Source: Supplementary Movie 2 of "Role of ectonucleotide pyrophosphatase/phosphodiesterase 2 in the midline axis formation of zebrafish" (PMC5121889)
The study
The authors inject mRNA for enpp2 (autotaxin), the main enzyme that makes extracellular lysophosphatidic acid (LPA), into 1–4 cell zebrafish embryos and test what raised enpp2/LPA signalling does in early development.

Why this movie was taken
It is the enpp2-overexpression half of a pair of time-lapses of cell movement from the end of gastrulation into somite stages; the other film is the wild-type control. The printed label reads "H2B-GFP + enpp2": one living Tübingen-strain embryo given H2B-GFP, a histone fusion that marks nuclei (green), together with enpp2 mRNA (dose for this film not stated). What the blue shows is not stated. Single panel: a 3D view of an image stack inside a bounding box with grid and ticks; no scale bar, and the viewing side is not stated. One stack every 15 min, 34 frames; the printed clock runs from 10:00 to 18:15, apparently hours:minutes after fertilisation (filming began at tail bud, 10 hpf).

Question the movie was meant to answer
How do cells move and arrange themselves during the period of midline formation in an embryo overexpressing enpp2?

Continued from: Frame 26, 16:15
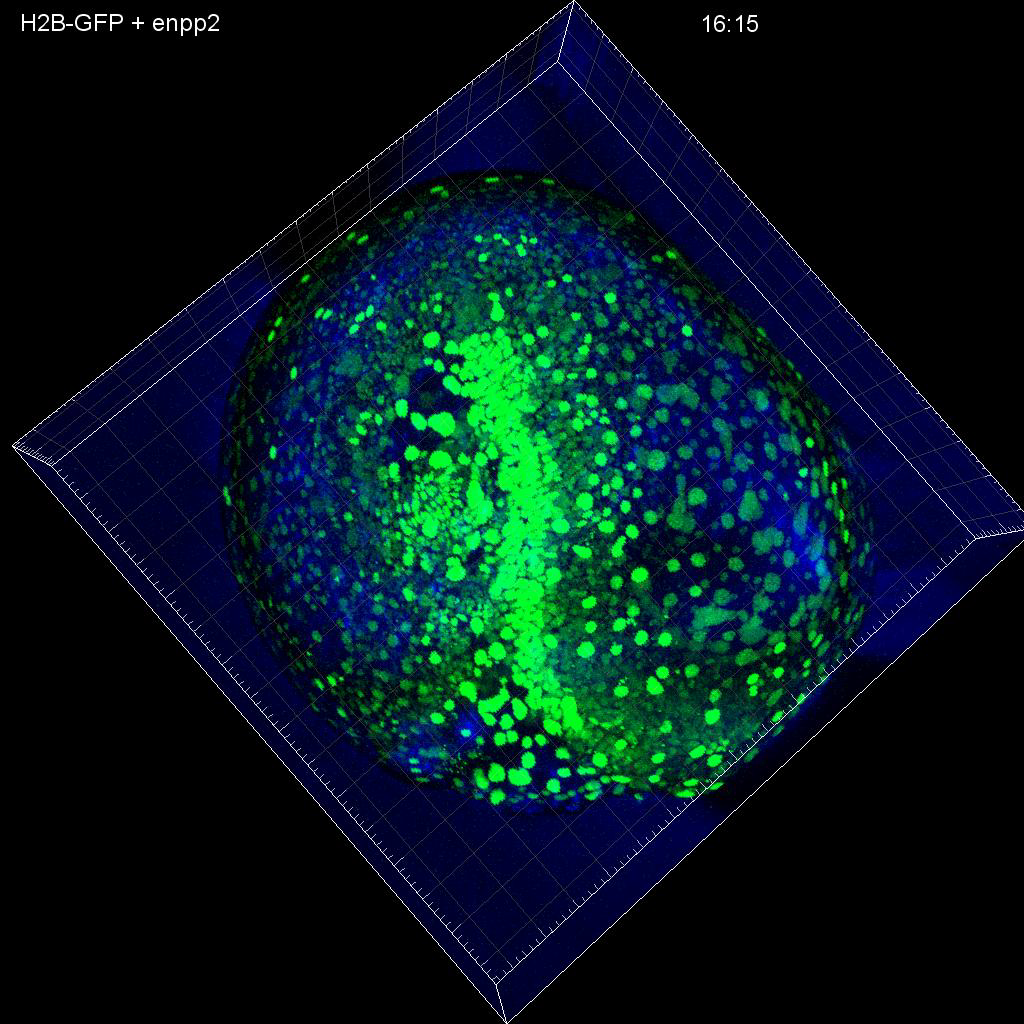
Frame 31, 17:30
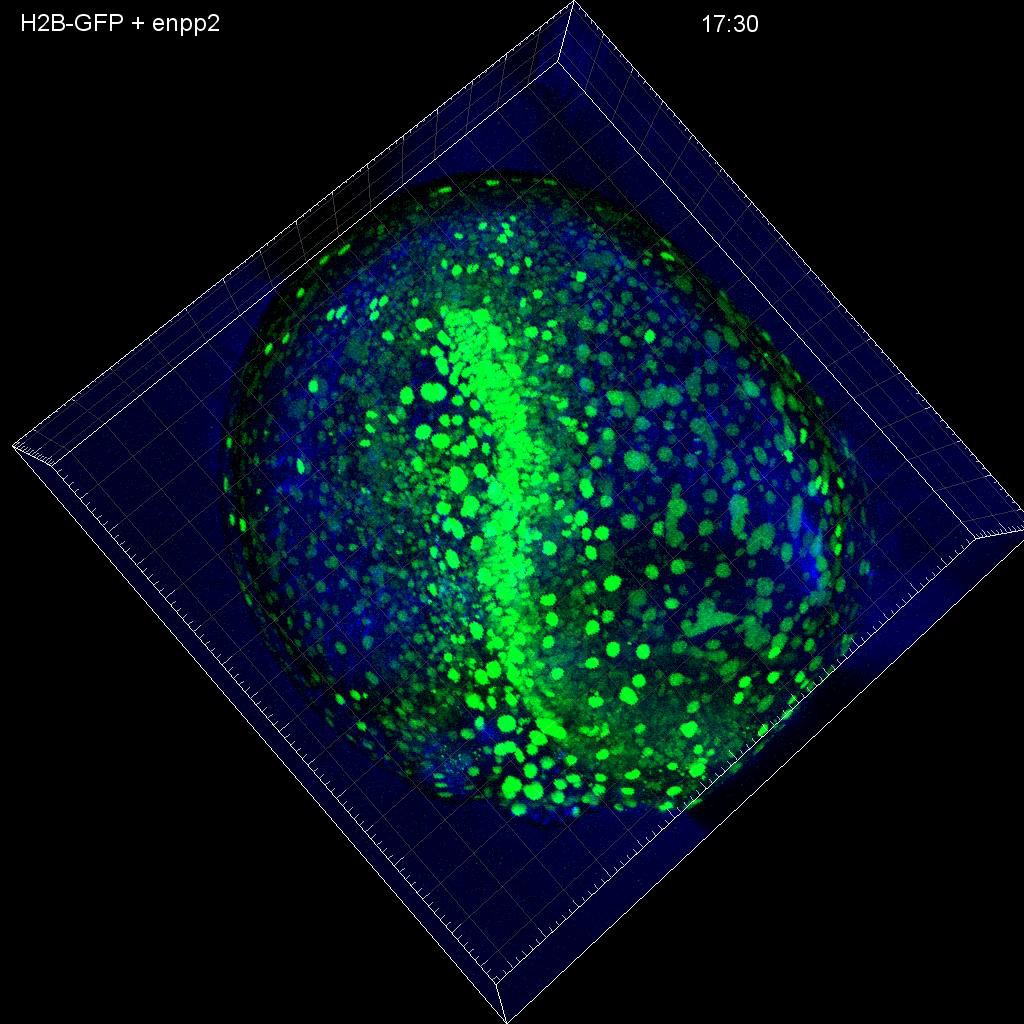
The embryo is consolidating one midline-like rod. The packed band narrows, most clearly along its middle, and shifts as a unit toward the opposing side, while its length increases only slightly. Continued medial packing probably drives this. A forming neural keel or rod is one possibility at this age and notochord another, but nuclei alone cannot decide.

The opposing compact cluster fades in place: its small nuclei dim from 16:45 and by 17:15 are about as faint as the other small nuclei beside the rod, with large round nuclei standing out over them. They are dimmer, not gone. The cells probably sank deeper or spread, and overall signal falls only slightly; no wave of fragmented nuclei suggests mass death. A last small pocket without small nuclei persists beside the rod at 17:30, about five hours after the wild-type opening sealed, so the two sides are joined along most but not all of the axis.

On the cleared flank, round nuclei, bright and dim alike, glide toward the rod, whereas three very large lobed nuclei among them hardly move. Some other irregular nuclei do travel. Probably a moving surface layer shears over parts of the yolk syncytium that stay nearly fixed. No somite rows are recognisable.

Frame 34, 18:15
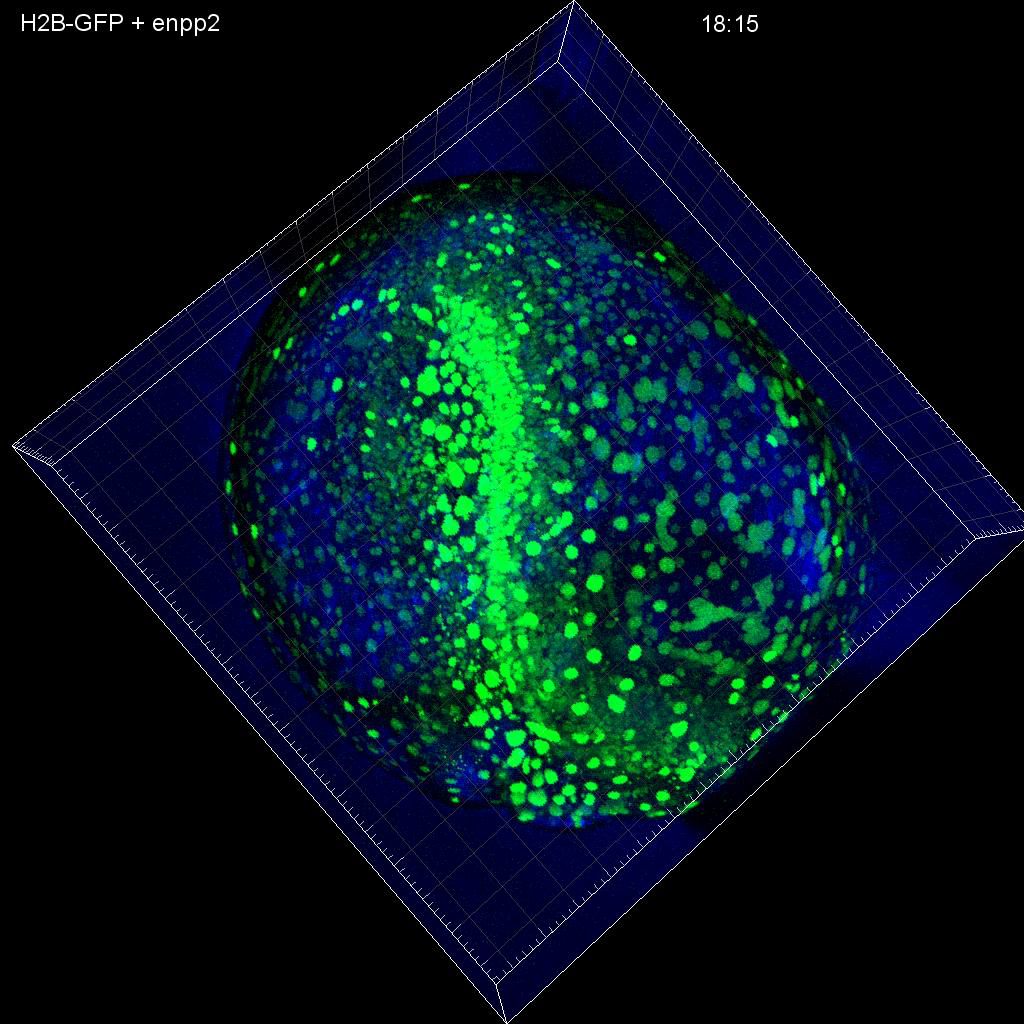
The embryo has reached a slower phase, refining one midline-like rod rather than building a new one. The rod shifts slightly toward the former opposing side, and its middle and inner end stay tightly packed. The outer end, toward the embryo's edge, loosens: by 18:15 its small nuclei no longer form a continuous dense band, and large round nuclei lie among them. Those cells may be moving deeper or spreading, or becoming hidden beneath surface cells; nuclei alone cannot distinguish these.

The last pocket beside the rod disappears by 18:00, so small cells now line the rod along both sides, and their signal falls away almost equally to each side of its middle. Large nuclei on both flanks close in on the rod, as if the probable enveloping layer is still being drawn medially. The largest lobed nuclei, probably yolk syncytial, scarcely move, although some dim nuclei drift too, so the two layers do not separate cleanly by brightness.

Tissue has therefore gathered into a single axis despite excess enpp2, but late. The wild-type embryo now has a broad, densely nucleated axis with a midline furrow and both ends bulging from the yolk. This embryo has a thin bright rod and no comparable bulge. Somite rows cannot be resolved in either film, so somite number cannot be compared; one embryo of each kind cannot assign the difference to enpp2.

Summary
Zebrafish embryos finish covering their yolk and build their axis by convergence and extension: cells move medially, intercalate, and form a longer, narrower tissue. LPA made outside cells by enpp2 can affect adhesion and motility, and this embryo carries excess enpp2. H2B-GFP follows its nuclei.

At 10:00 small nuclei ring a large sparse opening, probably the still uncovered vegetal yolk. From 10:00 to 12:00 a packed sheet advances over it while dimmer cells approach from the opposite side, and it narrows like a slit. By 13:00–14:00 the sheet becomes a straight band, meeting the opposing mass at a waist but leaving two diverging arms. By 16:15 the outer arm has swung inward, giving one slim rod. The brighter opposing cluster fades by 17:15, and the last open pocket closes between 17:30 and 18:00. By 18:15 the rod's outer end has loosened. Large nuclei are probably a mixture of enveloping and yolk syncytial layers. Individual neighbour exchanges were not followed, so intercalation is inferred.

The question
With excess enpp2, cells still converge collectively: a broad sheet (10:00–11:15) narrows and lengthens into a band (14:00), then into a single midline-like rod (16:15–18:15). But they close over the yolk late and unevenly. The wild-type opening contracts in both directions, covers about 2% of the embryo's outline at 11:15 and is sealed by 12:30. Here it covers about 13% at 11:15, splits the converging tissue into two sides at 13:00–14:00, and leaves a pocket until about 17:30. The two arms at 14:00 do not persist as two axes.

At the end the wild type has a broad axis bulging at both ends, while this embryo has a thin bright rod without a clear bulge. These are one embryo of each kind, perhaps viewed differently and at different magnification, so the pair cannot prove that enpp2 caused the delay. Somites cannot be resolved in either film, and notochord or neural tissue cannot be identified from nuclei alone, so their absence here is not evidence of a defect.

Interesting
1. The opening closes as a slit, about five hours after the wild-type one sealed. Slow movement of embryonic cells while the covering layers advance would leave such a gap and hold the two sides of the axis apart; cofilin-depleted embryos show such uncoupling, with deep-cell but not enveloping-layer spreading impaired (PMC3008747). Confidence is high for the delay in this embryo and low for the cause. The rod looks one-sided, but dim small nuclei cover the other side too, so uneven label inheritance may exaggerate this. Layer-specific labels, an even co-injected tracer and several embryos of each kind would test it.

2. A probable enveloping-layer cell in the opening goes from two touching nuclei (11:45) to one chromatin figure in a halo (12:00), at least three masses (12:15) and a lobed cluster (12:45), as in a multipolar division. A hazy, speckled body near the embryo's edge, already present at 10:00, keeps nearly the same place to 18:15 and may be a similar division that failed, or a dying cell. Confidence is moderate for the first and low for the second. Membrane and spindle labels with control counts could decide.

3. On the cleared flank, three very large lobed nuclei hardly move from 16:15 to 17:30 while round nuclei beside them, bright or dim, glide toward the rod. This suggests layers sliding over a partly fixed syncytium. Other irregular nuclei do travel, so confidence is moderate. Layer-specific labels and tracking with depth would test it, and matched tracking in controls would show whether LPA changes the coupling.

